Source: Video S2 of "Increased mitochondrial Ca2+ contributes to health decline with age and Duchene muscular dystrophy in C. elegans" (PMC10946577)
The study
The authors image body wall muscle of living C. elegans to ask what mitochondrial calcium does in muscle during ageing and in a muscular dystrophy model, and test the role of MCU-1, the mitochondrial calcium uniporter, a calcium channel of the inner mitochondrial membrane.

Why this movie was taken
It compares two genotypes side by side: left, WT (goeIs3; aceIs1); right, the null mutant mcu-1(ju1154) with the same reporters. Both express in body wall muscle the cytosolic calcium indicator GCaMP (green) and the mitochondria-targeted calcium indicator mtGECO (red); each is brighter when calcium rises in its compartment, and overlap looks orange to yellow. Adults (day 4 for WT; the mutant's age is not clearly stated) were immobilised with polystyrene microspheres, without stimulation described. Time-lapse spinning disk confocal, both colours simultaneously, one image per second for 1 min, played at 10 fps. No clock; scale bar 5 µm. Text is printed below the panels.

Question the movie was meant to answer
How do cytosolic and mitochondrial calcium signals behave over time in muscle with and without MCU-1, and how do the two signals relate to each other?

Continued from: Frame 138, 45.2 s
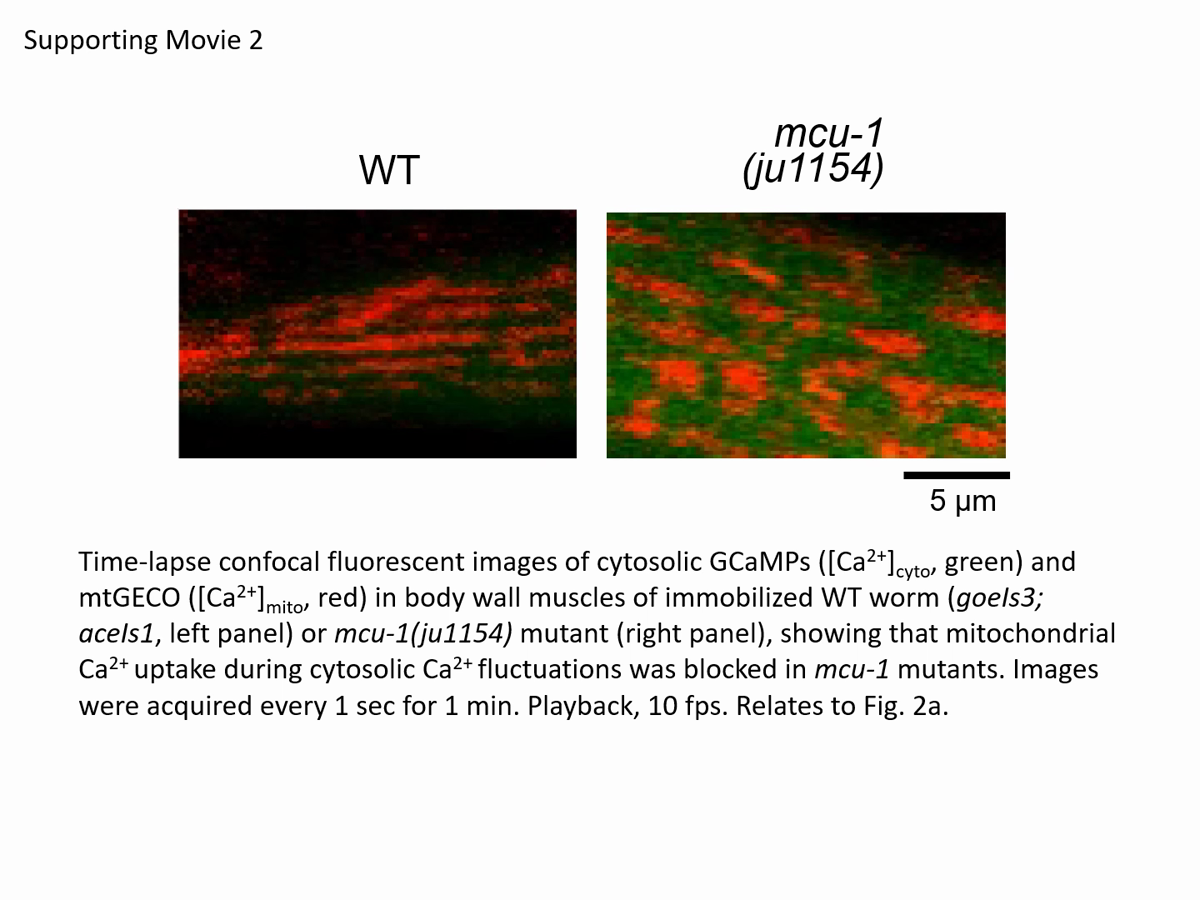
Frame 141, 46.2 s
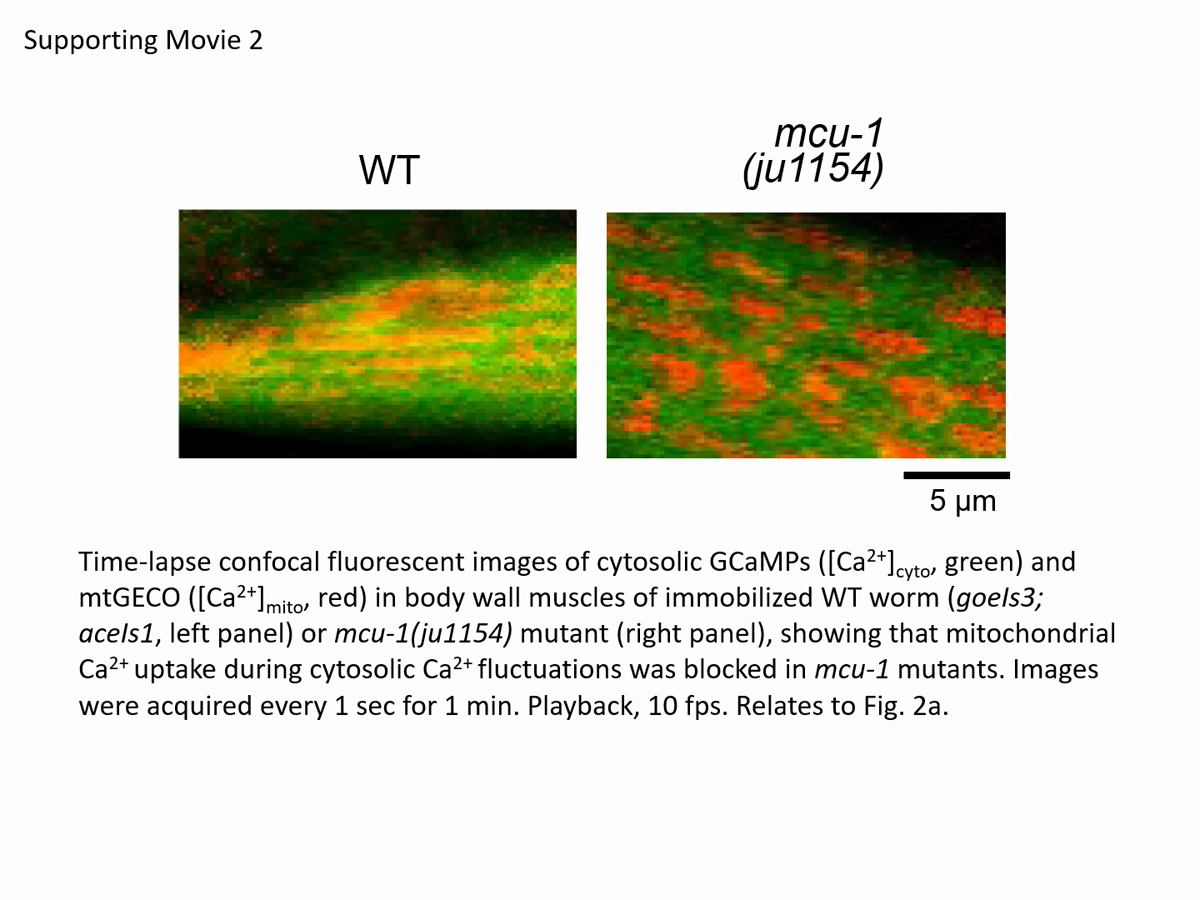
Both muscles raise cytosolic calcium in this second. The WT muscle fires its third transient, so the faint GCaMP signal at 45 s was probably its first moment rather than a separate small event. GCaMP climbs to bright across the whole visible muscle, about 17 s after the second transient reached this stage, and the mitochondria again slide along the fibre by up to about a micrometre as the muscle contracts. Renewed firing probably opens voltage-gated channels, adding calcium faster than the pumps can remove it. Catching a weak signal first suggests that this rise straddled two images, not that it was a different kind of event.

The WT mitochondria brighten along their parallel strands, as renewed uptake through MCU-1 would produce, but intense GCaMP light now overlaps them. Their signal after the cytosol clears must again decide how much calcium entered the matrix.

The mutant muscle is in a fourth cytosolic rise: GCaMP increases by about half throughout the visible cytosol, confirming the slight brightening at 45 s. The two worms are separate, so the shared timing is coincidence. Signal over the mutant's mitochondria rises by about as much as between them, which points to GCaMP light rather than a clear mtGECO gain.

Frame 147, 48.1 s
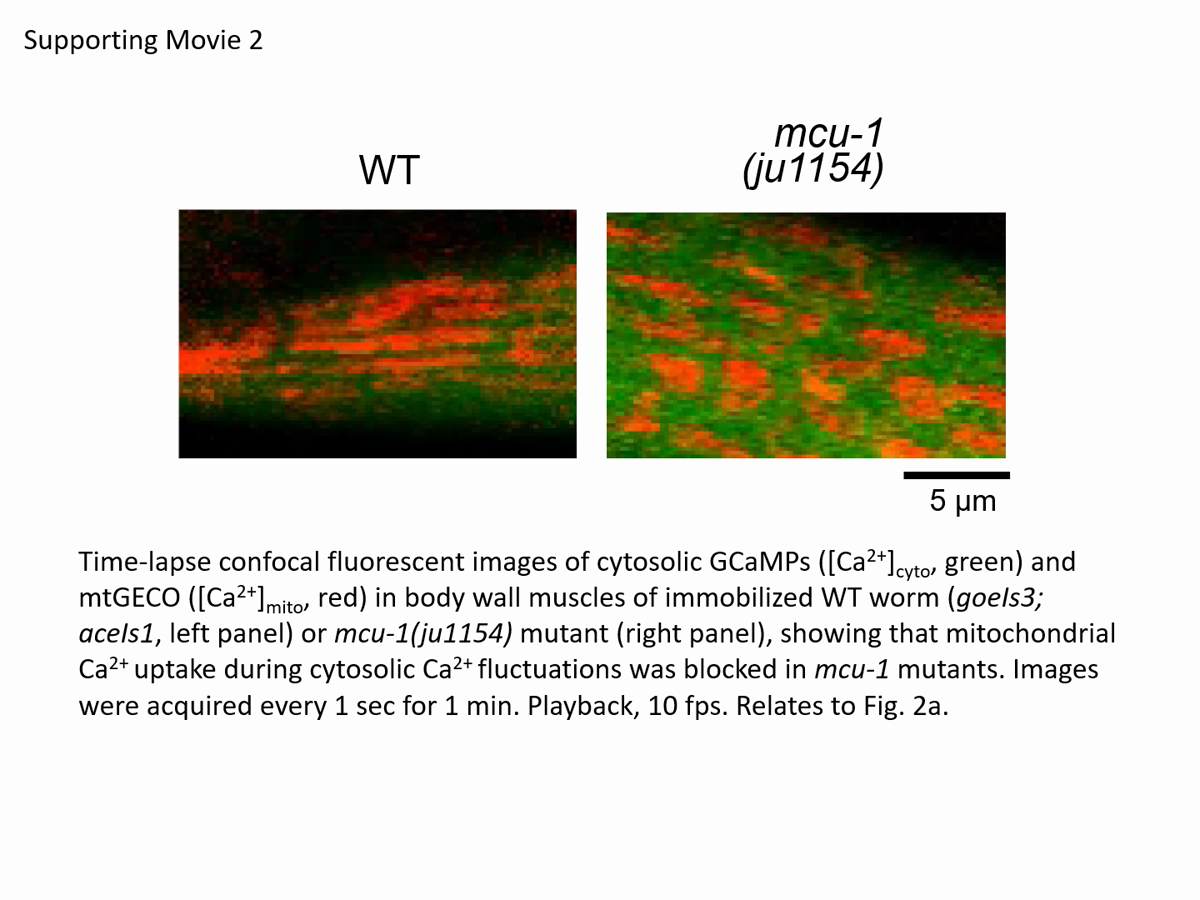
The WT muscle is clearing its third transient on much the same schedule as the first two. GCaMP dims partway by 47 s, then falls steeply across the whole muscle to a little under half its peak by 48 s. This similar course supports a repeated, self-limited event, with firing and release ending and SERCA and plasma membrane pumps taking over.

The WT mitochondria stay strongly lit by mtGECO as the cytosol empties, so their parallel strands reappear sharply and look brighter than before this transient. Leaked GCaMP light cannot explain all of that. A third matrix load following a third cytosolic rise makes uptake through MCU-1 more convincing, and it argues against bleaching or one-way focal drift as the main cause of the earlier fades.

The mutant muscle's fourth rise peaks near 47 s, at almost twice the GCaMP level of 44 s, and has begun to subside by 48 s. Over this one second its cytosol loses about a tenth of its signal while the WT loses nearly half, so the mutant again clears calcium far more slowly. Its mitochondria show no mtGECO gain beyond the overlapping GCaMP light.

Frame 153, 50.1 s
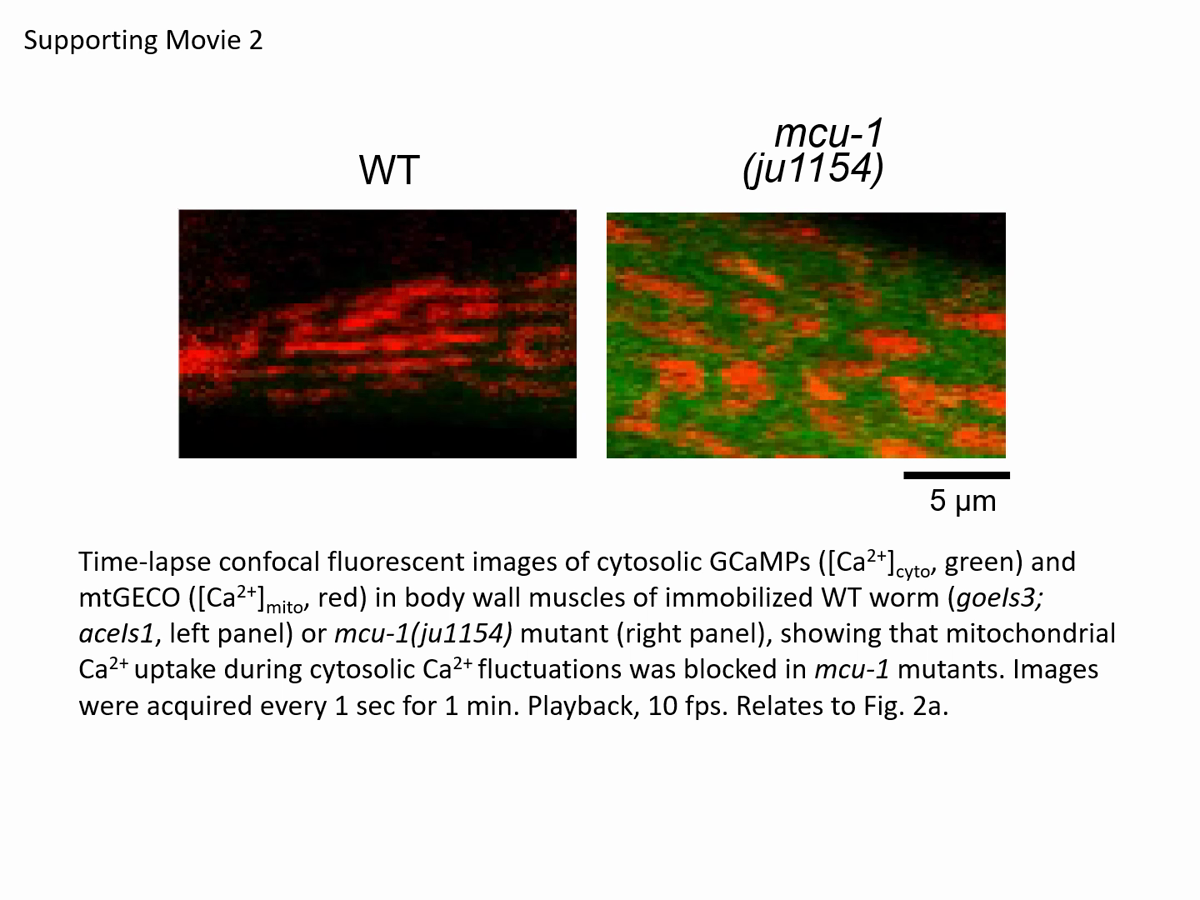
The WT muscle nearly finishes clearing its third transient. GCaMP halves again by 49 s and is down to about an eighth of its peak at 50 s, about four seconds after that peak. Near-complete clearance after all three transients suggests that SERCA and plasma membrane pumps keep up with this firing rate.

The WT mitochondria keep bright mtGECO strands, roughly a fifth above their level before this transient, while the cytosol around them darkens. For a third time the matrix signal outlasts the cytosolic one, as expected if calcium enters through MCU-1 and exchangers return it more slowly, although slow unbinding from mtGECO could lengthen the lag.

The mutant muscle is clearing its fourth rise at its usual gradual pace, with GCaMP down by about a seventh in two seconds and still well above its level at 44 s. Its mitochondria lose overlapping GCaMP light and show no clear mtGECO gain, so the fourth rise too has so far passed without a detectable matrix response.

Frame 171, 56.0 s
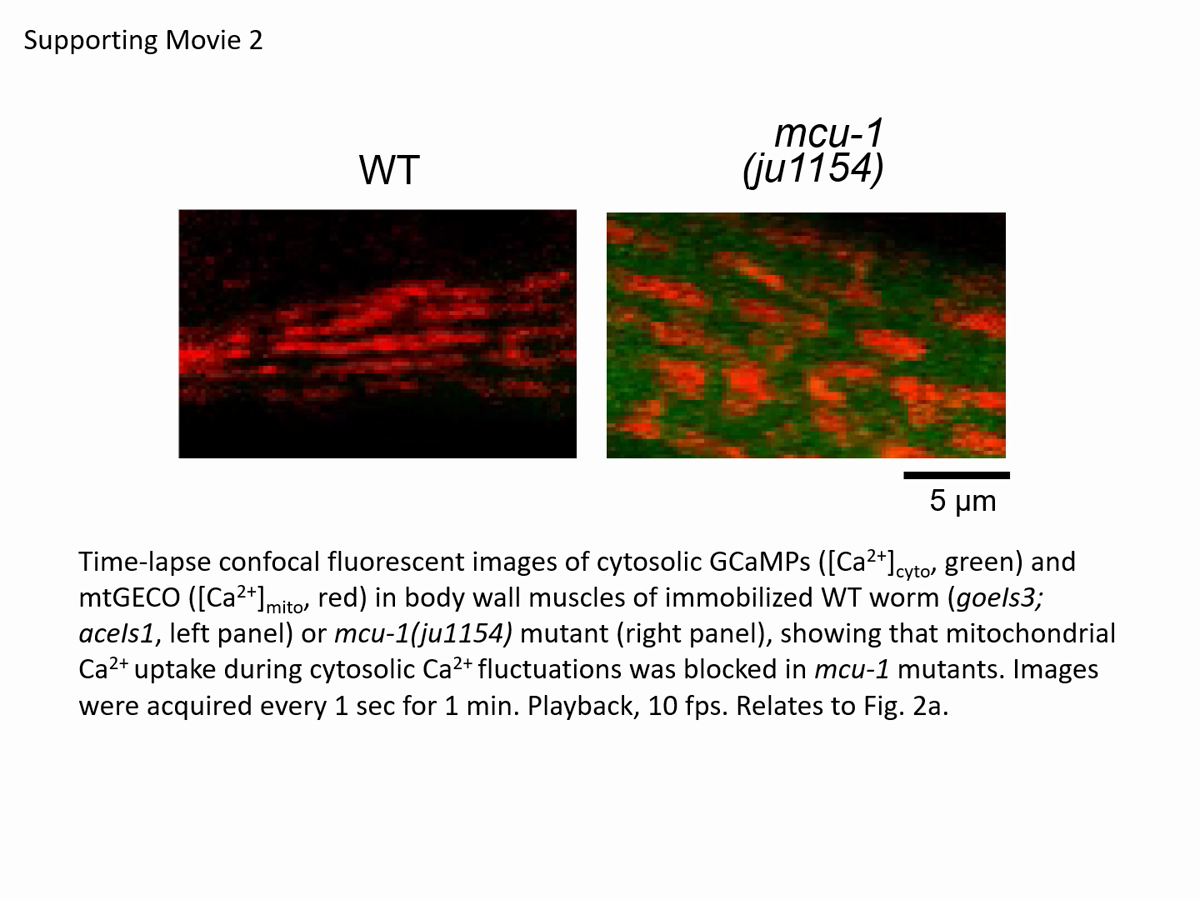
The mutant muscle clears its fourth cytosolic rise, back to about its dimmest level so far. GCaMP dims throughout the visible cytosol by about a third from 50 to 56 s, fastest at first, as pumps outpace continuing entry or leak, with some bleaching possible. The mutant's "moderate" level is therefore not a fixed resting value but the changing balance between rises and slow clearance.

The mutant's mitochondria change somewhat in outline, and one now looks curved, probably through small movement or focal drift. Signal at any one place falls as they shift and lose overlapping GCaMP light, but they stand out from the cytosol about as well as before, so there is no sign of a delayed matrix load after the fourth rise.

The WT cytosol stays nearly dark, with no fourth transient. Its mitochondria dim by about a tenth but still carry clear mtGECO signal, consistent with slow export of the third calcium load. The strands also slide back along the fibre as the muscle relaxes, so a change of focus may contribute.

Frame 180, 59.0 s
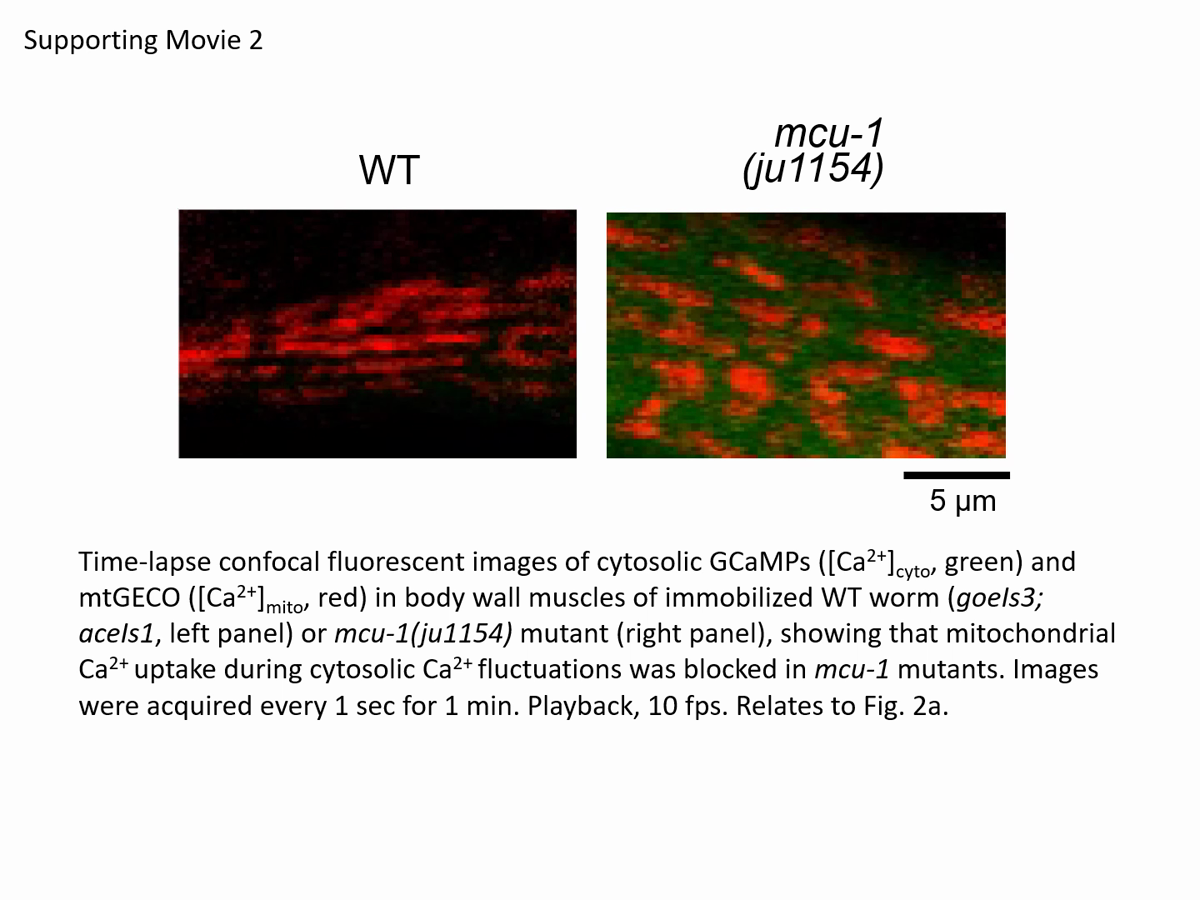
Neither muscle fires in these three seconds, and calcium still drifts down in different compartments. In the mutant, GCaMP dims slightly further throughout the visible cytosol from 56 to 59 s, to its lowest level yet, so its slow decline had not finished at 56 s; pumps probably still outpace entry or leak, though bleaching may add. Its mitochondria show no mtGECO gain, and the small changes in their outline suggest movement or focal drift.

The WT cytosol stays nearly dark, while its mitochondria dim a little more, consistent with continued slow matrix export, although such a small change could include bleaching or drift.

So far, all three WT transients were followed by an mtGECO gain that outlasted GCaMP, whereas four mutant rises brought no clear gain. This supports the authors' reading that uptake is blocked without MCU-1. However, this is one muscle per genotype, the mutant's rises were smaller and began from visible GCaMP, and an mtGECO near saturation there could hide uptake.

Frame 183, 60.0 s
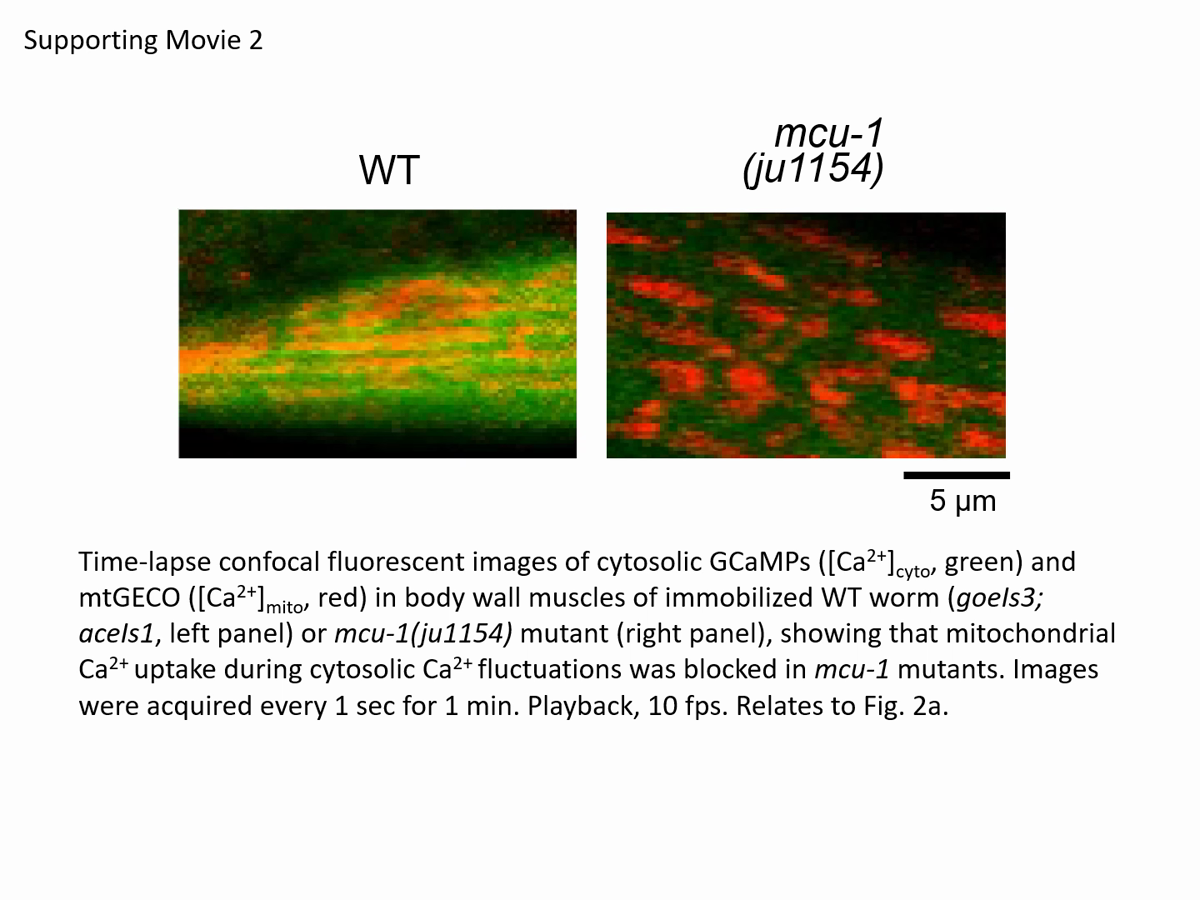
The WT muscle fires a fourth cytosolic calcium transient at the end of the minute. GCaMP again goes from nearly dark to bright across the whole visible muscle within one second, about 14 s after the third transient, and the mitochondria slide along the fibre once more as the muscle contracts. The four events are roughly 14 to 17 s apart, which suggests recurring spontaneous excitation, from motor neurons or the muscle itself, with pumps resetting the cytosol each time. The mutant's rises came at a similar pace, 12 to 15 s apart, so losing MCU-1 did not obviously change the rhythm.

The WT mitochondria keep their parallel pattern and brighten, as after earlier onsets. Renewed uptake through MCU-1 is likely, but GCaMP light overlaps them and the one-minute recording stops before the cytosol clears, so this event cannot be counted with the three lasting mtGECO gains.

The mutant muscle continues its slow decline, with GCaMP slightly dimmer and no clear mtGECO gain; the overall comparison is unchanged.

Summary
Excitation of body wall muscle raises cytosolic calcium for contraction, and pumps then clear it. MCU-1 offers part of each rise a route into the mitochondrial matrix, where exchangers probably return it more slowly.

The WT muscle alternated quiet periods with abrupt, cell-wide GCaMP transients beginning near 14, 29, 45 and 60 s, and was probably settling after an earlier one when recording began. Each came with a contraction: the mitochondria slid along the fibre by about half a micrometre or more, then returned over roughly ten seconds. After about a one- to two-second plateau GCaMP fell with a time constant near 1.5 s. After each of the three complete transients mtGECO stayed about a fifth to a third above its earlier level, then faded over roughly ten seconds, as expected for uptake followed by slow export. The recording stopped at the fourth onset.

The mutant muscle started with visible cytosolic GCaMP and showed four broad rises, peaking near 6, 20, 32 and 47 s. Each built up over about two seconds and cleared with a time constant of 6 to 9 s, so the next rise began before GCaMP had settled. Its mitochondria hardly moved with these rises. Its mtGECO signal showed no clear gain during or after any of them; apparent changes over mitochondria followed overlapping GCaMP light.

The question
The movie answers partly. In WT muscle, the matrix signal rises with each complete cytosolic transient and outlasts it: compare 13, 18, 28, 34, 44 and 50 s. At 18, 34 and 50 s GCaMP is nearly dark while mtGECO remains well above its earlier level, so leaked light cannot explain it. At the GCaMP peaks, by contrast, most of the added mtGECO signal could be leak. In the mutant, cytosolic calcium nearly doubles at the later rises (20, 32 and 47 s, with recoveries near 28, 40 and 56 s) without a clear mtGECO response. This supports a need for MCU-1 in rapid uptake. It agrees with work on worm pharynx, where MCU-1 was needed for large mitochondrial rises, although small beat-to-beat ones persisted without it [PMC7696937]. However, there is one muscle per genotype, the mutant rises are smaller and start from a visible level, and mtGECO near saturation or a small uptake cannot be excluded. The WT fade also runs alongside relaxation, so a change of focus may add to it.

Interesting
1. Both muscles are excited every 12 to 17 s, in separate worms. Recordings from WT worm muscle show spontaneous bursts of about ten action potentials at roughly 0.1 Hz [PMC8937234], which could explain both this pace and a plateau longer than one action potential. The spacing is clear; its source is not. Longer recordings, with motor neurons silenced or imaged alongside, would test it.

2. The mutant clears its cytosol about four to six times more slowly. Mitochondrial uptake might normally sharpen clearance, and the paper's Ru360 movie, in which the uniporter was blocked in WT muscle, shows slow declines too. Against this, in mouse muscle MCU loss abolished uptake with little change, or a slight fall, in cytosolic signals [PMC9297197]. Prolonged excitation, age or another region of muscle could also slow the decline. The kinetic difference is clear; its cause is not. Matched optogenetic stimulation, calibrated or ratiometric imaging, and muscle-specific MCU-1 rescue would help.

3. Mutant mitochondria look shorter and blockier than the slender WT strands, but this is probably not a genotype effect. The WT panel of the paper's muscular dystrophy movie, whose GCaMP time course matches this WT muscle almost exactly and so is probably the same recording, shows blockier mitochondria. Region and focal plane therefore matter. Age-matched three-dimensional imaging with a calcium-insensitive matrix marker would settle this, and the same marker would check whether the WT mtGECO fade is calcium export or movement.

